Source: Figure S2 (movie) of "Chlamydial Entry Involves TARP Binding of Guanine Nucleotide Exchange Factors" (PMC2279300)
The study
The authors ask which host signalling molecules act when Chlamydia trachomatis enters non-phagocytic cells, using peptide pulldowns, siRNA depletion, inhibitors and imaging of infected cells.

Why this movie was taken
To follow the lipid PI(3,4,5)P3 in living cells during infection. Cos-7 cells express BTK-PH-GFP (green), the pleckstrin homology domain of Bruton's tyrosine kinase fused to GFP, a probe that binds PI(3,4,5)P3. The bacteria are C. trachomatis serovar L2 elementary bodies labelled with the dye CMTPX (red); some in such preparations are likely non-infectious. One panel, a red-green composite. The caption lists mock-treated (A) and wortmannin-treated (B) cells, but a separate movie is given for wortmannin, so this is most likely the mock-treated cell. The printed clock runs from 0 to about 603 s over 60 frames, about 10 s per frame on average, although the caption says 5 s intervals. No scale bar is shown.

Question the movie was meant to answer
Does the distribution of the PI(3,4,5)P3 probe change during infection, and if so where, when and for how long?

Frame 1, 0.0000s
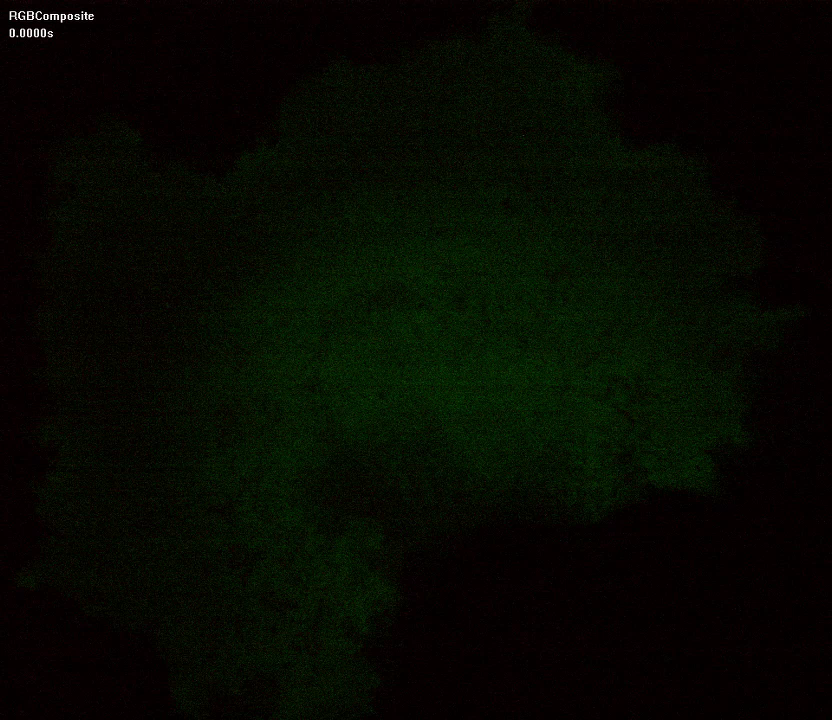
The Cos-7 cell is at baseline: its PI(3,4,5)P3 probe is spread through the cytoplasm, and no elementary body is recognisable on it yet. Cos-7 cells are flat, fibroblast-like and not professional phagocytes, so a chlamydial elementary body, the small infectious form, must induce its own uptake. From other work, it attaches to the surface and injects effectors that drive local actin remodelling and entry.

PI(3,4,5)P3 is normally scarce. Class I PI3-kinases make it from PI(4,5)P2 in the plasma membrane, and phosphatases such as PTEN and SHIP soon remove it. Where it builds up, it recruits PH-domain proteins, including regulators of kinases and Rac. BTK-PH-GFP reports this by moving from cytosol to membrane, so the experiment asks whether bacterial contact creates a local, short-lived patch of the lipid.

Here the probe is dim and diffuse, with no bright spots, rings or enriched margin. It is stronger over the middle, probably because the cell is thicker there, and fades into thin, ragged lamellae; small dark gaps are probably organelles excluding it. This fits low resting PI(3,4,5)P3, though so faint a signal could hide modest membrane binding. Without visible CMTPX-labelled bacteria, this serves as a pre-contact reference.

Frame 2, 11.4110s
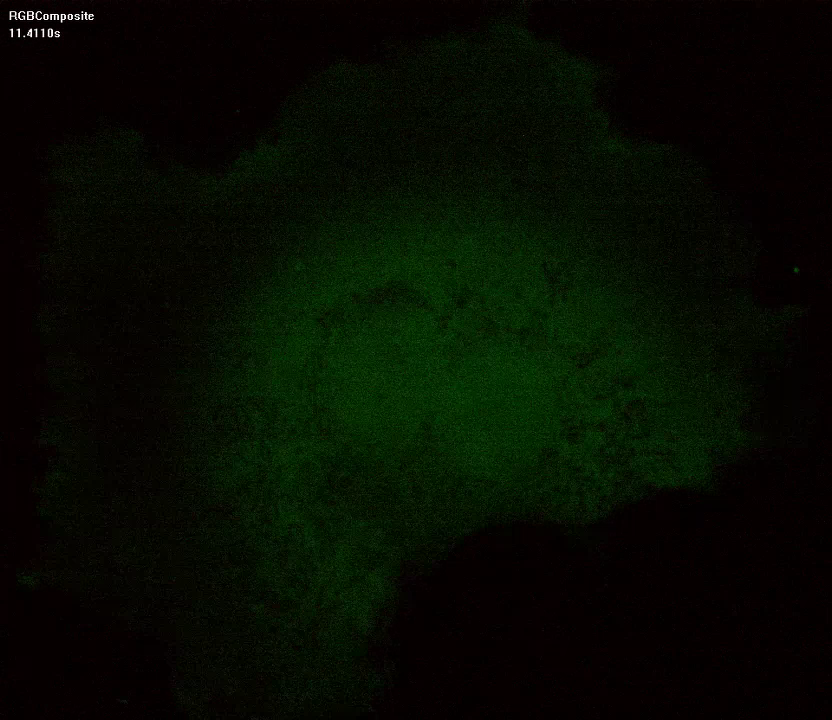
The cell shows no local PI(3,4,5)P3 response yet: over these 11 s its probe forms no patch, ring or bright margin. The centre does look brighter and more structured, but smooth central signal, many dark gaps and dim cytoplasm near the concave edge all become clearer together. That is better explained by a shift of focus into the thicker cell body than by lipid synthesis, which should draw the probe onto membrane.

The deeper view suggests that the smooth central area, partly bordered by a dark arc, is the nucleus. BTK-PH-GFP is probably small enough to diffuse in, so the central brightness I put down to thickness may be partly nuclear probe. The gaps around it are probably vesicles or mitochondria excluding cytosolic probe.

A tiny spot lies just beyond the cell margin, but it carries GFP-channel signal rather than clear CMTPX, so I would not call it an elementary body. No bacterial contact can be identified with confidence.

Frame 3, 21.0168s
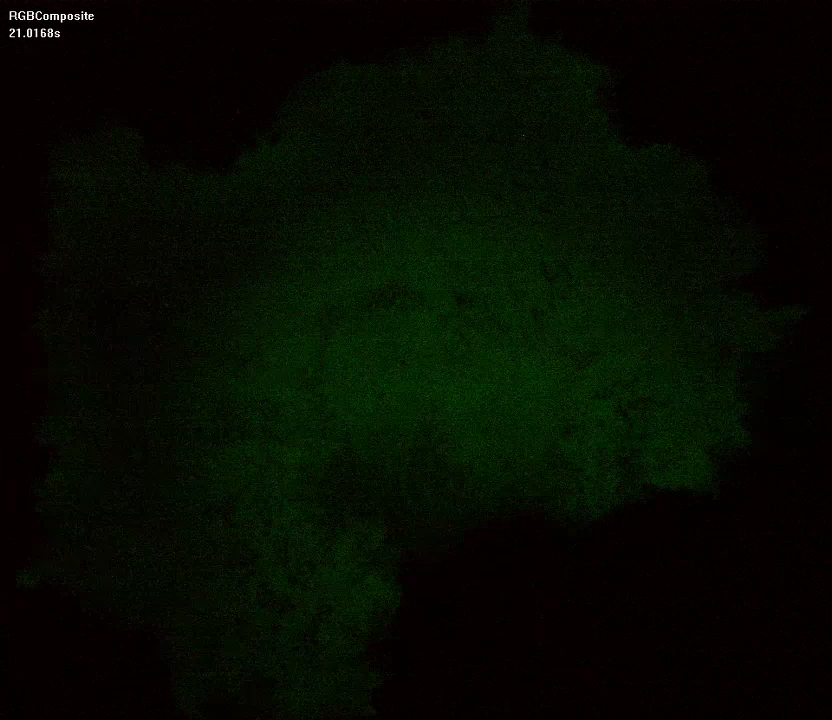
The cell still shows no local PI(3,4,5)P3 response at 21 s. The central probe signal and the gaps left by organelles have faded again, and the cytoplasm beside the concave edge is darker, while the thin, ragged lamellae are outlined at least as clearly as before. Cytosolic probe captured by newly made lipid could also dim the cell centre, but the missing signal should then reappear as a membrane patch or brighter margin, and none is visible. This partial reversal within 10 s supports the earlier reading that the focal plane is shifting, now probably back toward the thin, substrate-facing part of the cell.

The dark arc persists faintly in the same place, consistent with the edge of a nucleus. The tiny GFP-only spot outside the cell has faded together with these higher structures, so it was probably a particle now out of focus rather than a host response. With no recognisable CMTPX-labelled bacterium on the cell, this remains a baseline, not evidence that contact fails to trigger signalling.

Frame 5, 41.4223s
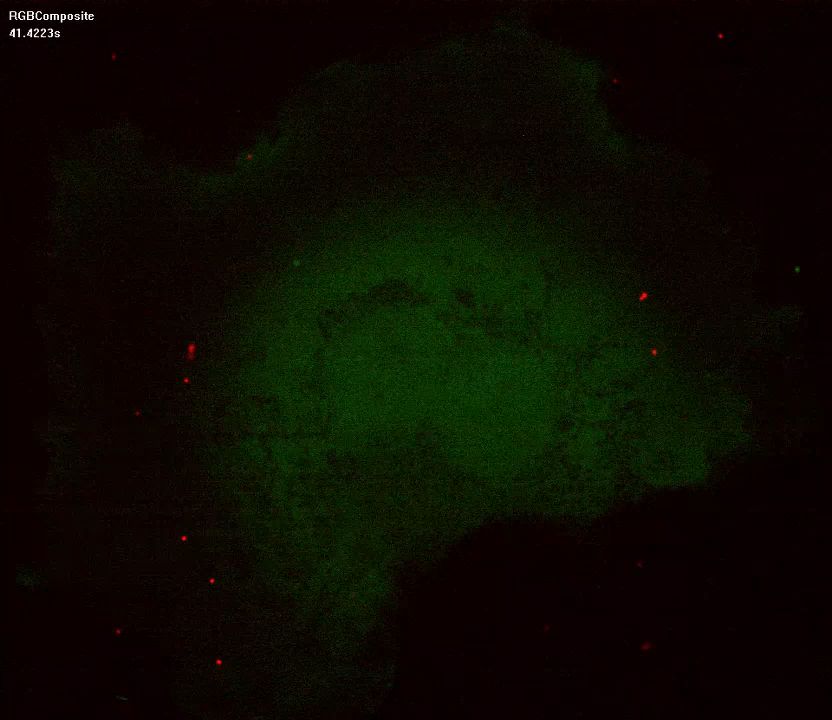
Elementary bodies have now reached the Cos-7 cell, but it shows no clear PI(3,4,5)P3 response to them. One CMTPX-labelled spot appears over a thin lamella at about 32 s, and over a dozen are present by 41 s, over the lamellae, near the margins and on bare substrate. The diffuse CMTPX-channel background also nearly doubles between 21 and 32 s, on bare substrate as well, so the bacterial suspension was probably added then, though a change of detector setting would look similar. Overlap with the cell does not prove attachment; the larger, elongated spots may be clumps or moving bacteria.

The probe forms no obvious patch around the bacteria over the lamellae. One elementary body sits against a brighter stretch of margin, but that edge was already faintly outlined before it appeared. Two tiny GFP-channel spots lack clear CMTPX; the one outside the cell has reappeared where it lay at 11 s, so it is probably a fixed particle that comes in and out of focus, and neither is secure evidence of host lipid.

The nuclear outline and organelle gaps sharpen while the lamellae fade, again fitting a higher focal plane.

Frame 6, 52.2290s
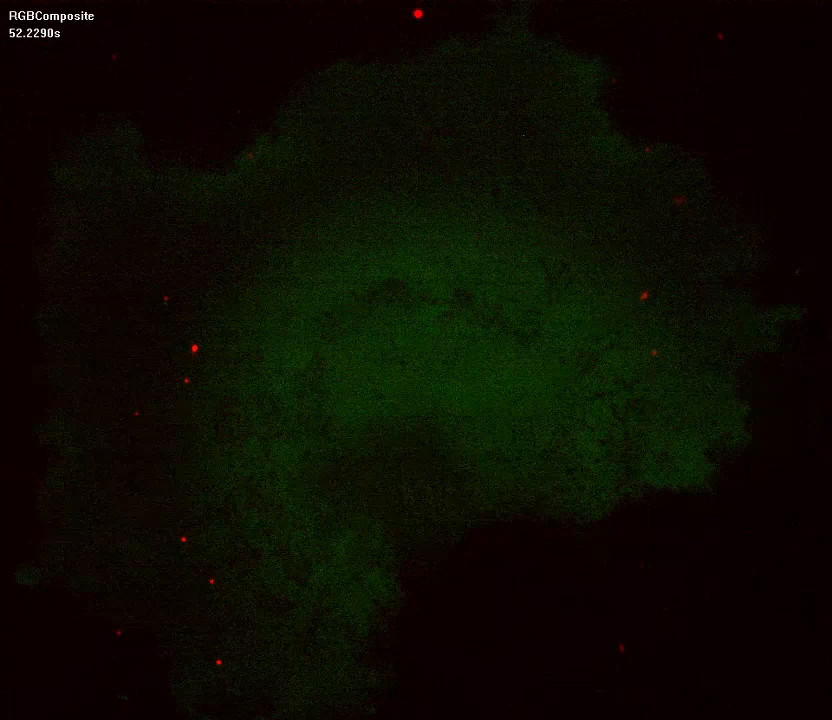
Several elementary bodies now appear to be held in place, but the Cos-7 cell still makes no detectable PI(3,4,5)P3 around them. At least seven CMTPX-labelled spots overlying the lamellae keep their positions over these 11 s, while others appear or vanish nearby, as expected if free particles are still arriving. Elementary bodies are non-motile, so one that holds still is probably bound; from other work, early binding uses heparan sulfate-like glycans before tighter attachment and effector injection. Some on bare substrate hold still too, however, so immobility alone does not prove a host receptor or entry.

The probe shows no ring or patch at these stationary bacteria, and the margin beside the one noted earlier is no brighter. Either the response needs longer contact, or these particles are not infectious, or the signal is too weak to see. The cell centre dims as the lamellae sharpen, again fitting a lower focal plane.

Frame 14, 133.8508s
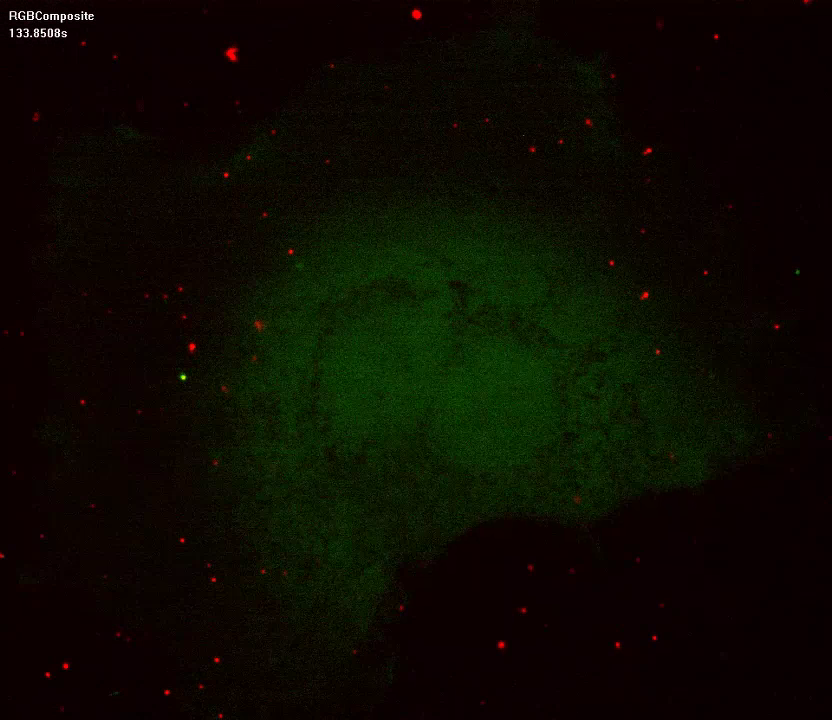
The Cos-7 cell now appears to make its first local PI(3,4,5)P3 response, confined to one bound bacterium over a thin lamella. This elementary body was the first to arrive, at about 32 s, and held its place without visible probe; between about 113 and 123 s a compact BTK-PH-GFP spot appears on it, brighter by 134 s. The lag of roughly 80-90 s suggests that binding alone is not enough. Probably the bacterium engages receptors or injects effectors that activate PI3-kinase in the membrane beneath it, while phosphatases help keep the lipid from spreading. From other work, the injected effector TarP signals partly through PI3-kinase and the Rac activator Vav2 (PMC12203932).

Bleed-through is unlikely, because larger, brighter CMTPX particles lack GFP signal. Refocusing could blur the exact onset, and a GFP-only spot off the cell warns against relying on one event. Dozens more bacteria are visible, but most show no probe, perhaps because they are newly arrived, loosely attached or non-infectious. Entry itself is not shown.

The smooth centre now resolves into two rounded areas, so the single nucleus I described may be bilobed or two nuclei.

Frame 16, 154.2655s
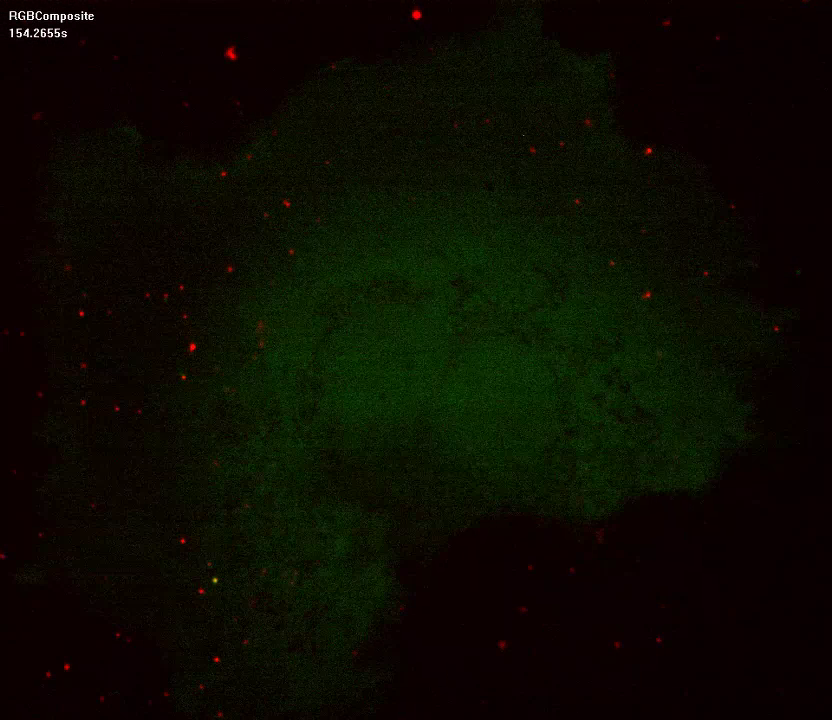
The Cos-7 cell's first PI(3,4,5)P3 patch is now fading, while a second appears at another bound bacterium. The first elementary body keeps its strong BTK-PH-GFP spot at 143 s but has only a trace at 154 s, giving a response of roughly 20 to 40 s. CMTPX remains in the same place, so the bacterium has not left. Loss of probe suggests that PI3-kinase activity has ended there and phosphatases such as PTEN or SHIP are removing the lipid. Entry could accompany this, but cannot be resolved here.

The second elementary body, over a lamella farther along the same side of the cell, has held its place since about 41 s without clear probe, then gains it between 143 and 154 s, after a wait of about 100 s. Similar brief signals starting at different times suggest that each contact triggers its own local response.

The lamellae sharpen as the nuclear area blurs, so a focal shift may exaggerate both changes; but one spot fading while a nearby one brightens is hard to explain by focus alone.

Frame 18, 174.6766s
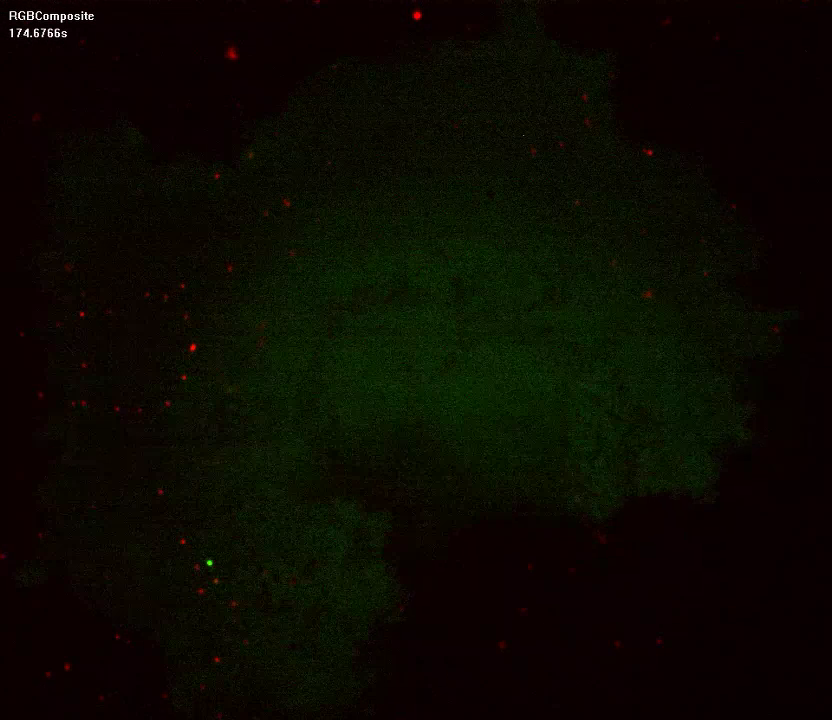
The Cos-7 cell starts a third PI(3,4,5)P3 response while the second one ends, at two bacteria lying close together on the same lamella. The third site had only a faint CMTPX spot at 154 s. It gains intense BTK-PH-GFP by 164 s and keeps it at 175 s, so PI3-kinase activity there probably rises within 10 s.

The second bacterium still carries some probe at 164 s but almost none at 175 s, while its CMTPX stays put, giving a pulse of roughly 10 to 30 s. Its overlap with the third signal argues against one patch simply moving. The first bacterium has now lost even its trace of probe, supporting lipid removal rather than departure of the bacterium.

The third patch stands out although the cell centre dims, so focus alone is unlikely to explain it. Its strong GFP over weak CMTPX also argues against bleed-through. A faint mixed signal at the upper margin may be another response, but is too weak to count. Most bacteria still show no probe.

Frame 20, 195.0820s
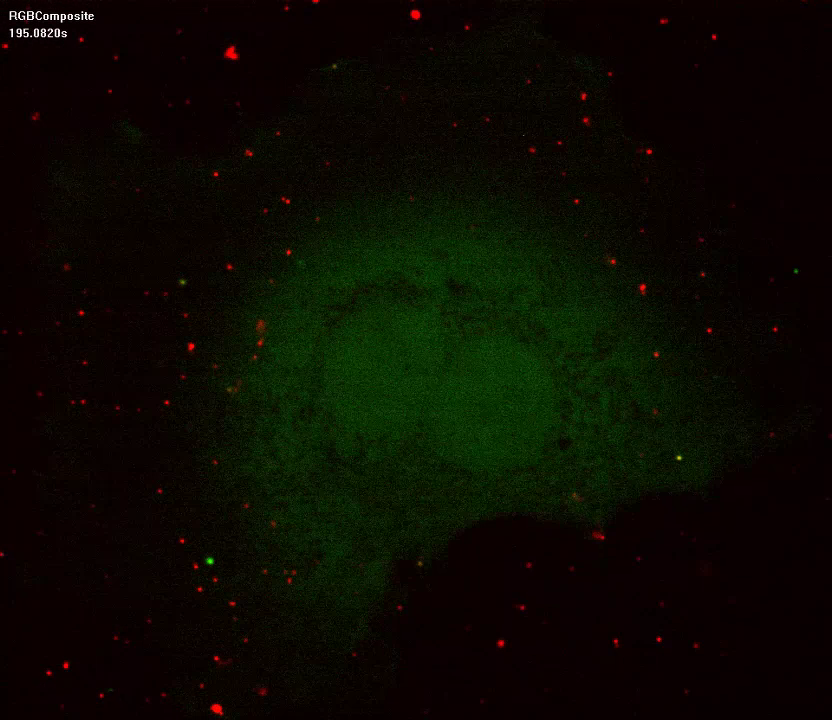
The Cos-7 cell sustains its third PI(3,4,5)P3 response while others probably begin elsewhere. The third patch holds strong BTK-PH-GFP from 164 through 195 s, at least about 30 s, so duration varies between sites. The tight confinement suggests PI3-kinase remains active there, balanced by local lipid removal, rather than a whole-cell rise.

Over the lamella on the same side, a bacterium showing mainly CMTPX at 175 s gains probe by 184 s and carries a clear mixed signal at 195 s. Another mixed spot appears near the opposite margin by 195 s, but its bacterium was not clearly visible beforehand, so arrival or refocusing could explain its sudden appearance. The faint upper-margin signal is now mostly CMTPX, leaving that candidate unresolved. A GFP-only spot near the far edge is not secure evidence either.

The two rounded nuclear areas sharpen as the lamellae fade, again fitting a higher focal plane, which may also account for many of the newly bright bacteria.

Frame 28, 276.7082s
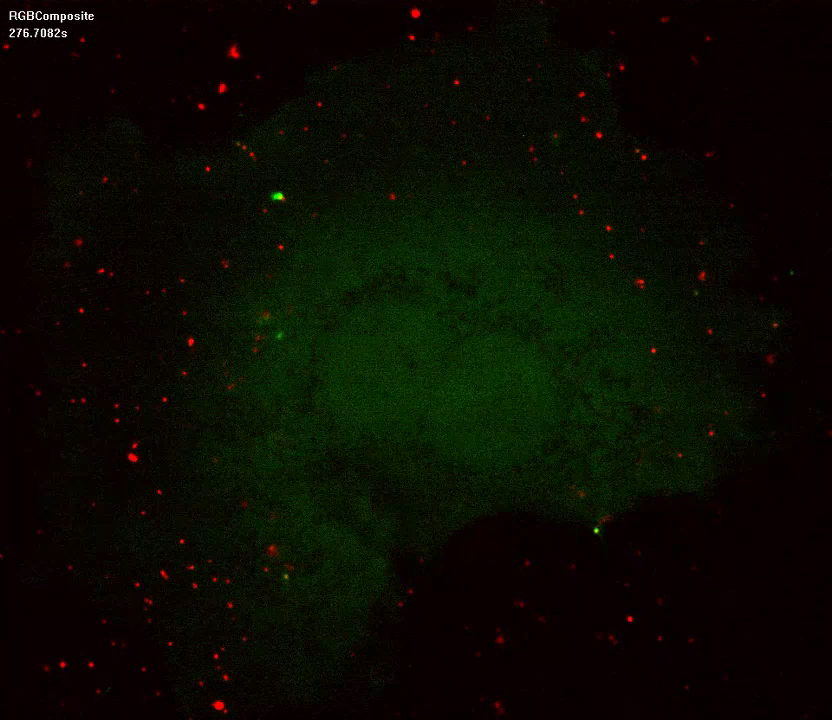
The Cos-7 cell is now making PI(3,4,5)P3 at many bacterial contacts, each switching on and off on its own schedule. The third patch ended by 204 s, a pulse of roughly 30 to 50 s. The clearest new case is a bacterium beside the perinuclear region: only CMTPX at 204 s, it gains BTK-PH-GFP by 225 s, holds it through 245 s, weakens by 266 s and is CMTPX-only again at 277 s, without leaving.

Just below it, a bacterial cluster lights up at several points by 236 s; by 266 s one still glows while its neighbours have faded, so PI3-kinase activity is probably controlled contact by contact. A nearby pair gains probe by 245 s and has a larger patch at 266 s that persists now, perhaps two merged responses. A fresh spot appears on the concave margin.

The focal plane drops at 277 s, exaggerating the latest losses, but the fading at 266 s preceded it. Most bacteria remain silent, and internalisation remains unresolved.

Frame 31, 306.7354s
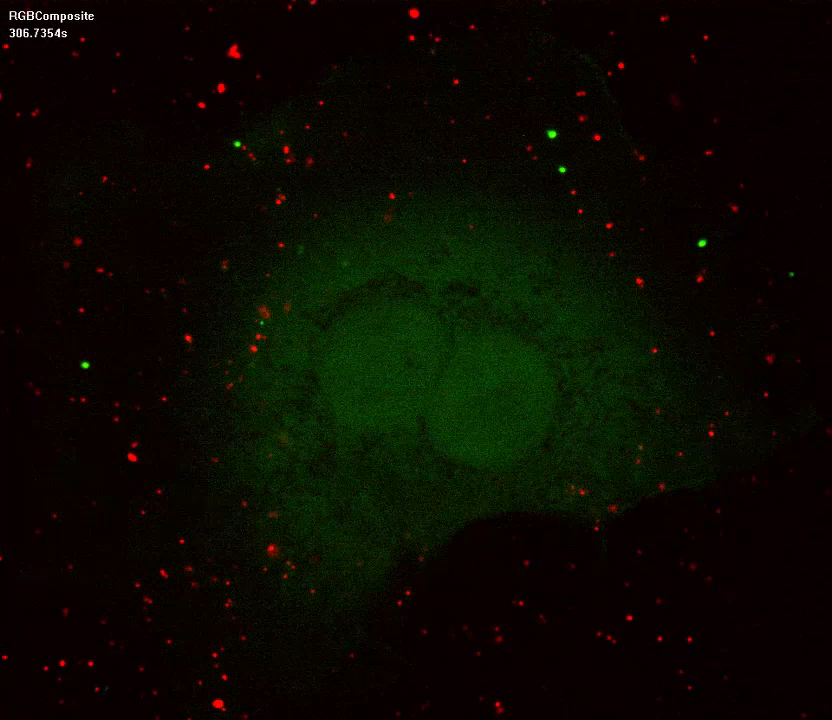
The Cos-7 cell ends one set of PI(3,4,5)P3 responses while starting another at separate contacts. The patch over the paired bacteria, on since 245 s, and the concave-margin patch both persist at 286 s but are gone by 297 s, with CMTPX spots still there. A perinuclear-cluster contact pulses between 286 and 297 s with a short tail, perhaps lipid along a small membrane fold. By 307 s only a small spot remains beside it.

Three sites on opposite lamellae build up over about 20 s: weak mixed signals at 286 s become bright BTK-PH-GFP spots by 297-307 s. A fourth nearby goes from faint to bright within 10 s, and an upper-margin contact strengthens and stays on. The bacteria at these sites do not gain CMTPX as the probe rises several-fold at the strongest of them, so refocusing is unlikely to explain the gains. Such variation probably reflects independent timing of PI3-kinase activation and lipid removal at each bacterium.

A dark boundary now separates the two rounded areas, favouring two nuclei over a bilobed one.

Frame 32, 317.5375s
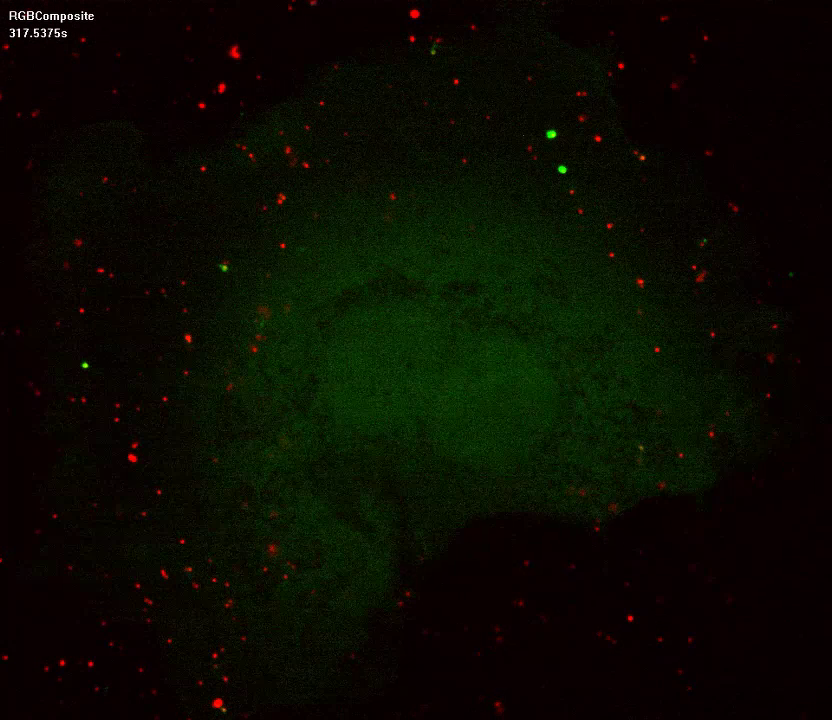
The Cos-7 cell keeps some PI(3,4,5)P3 responses going while ending others, even at contacts on the same lamella. Two neighbouring bacterial sites still hold strong BTK-PH-GFP, one slightly larger than before, while a third farther along that side collapses from a bright spot to a trace within 11 s. A bright site on the opposite upper lamella also loses its probe, and one near the outer edge on that side shrinks but persists. Small CMTPX spots remain at or beside both lost sites, so the lipid was probably removed, or synthesis stopped, without the bacteria leaving.

The lamellae sharpen as the nuclei blur, so the focal plane has dropped. That should favour lamellar spots, making defocus an unlikely cause of these losses. It does weaken the apparent loss of the small perinuclear spot.

A bacterium between the perinuclear cluster and the lamella, carrying mainly CMTPX before, now has clear probe, probably a new response. A faint mixed signal near the concave side is too weak to count.

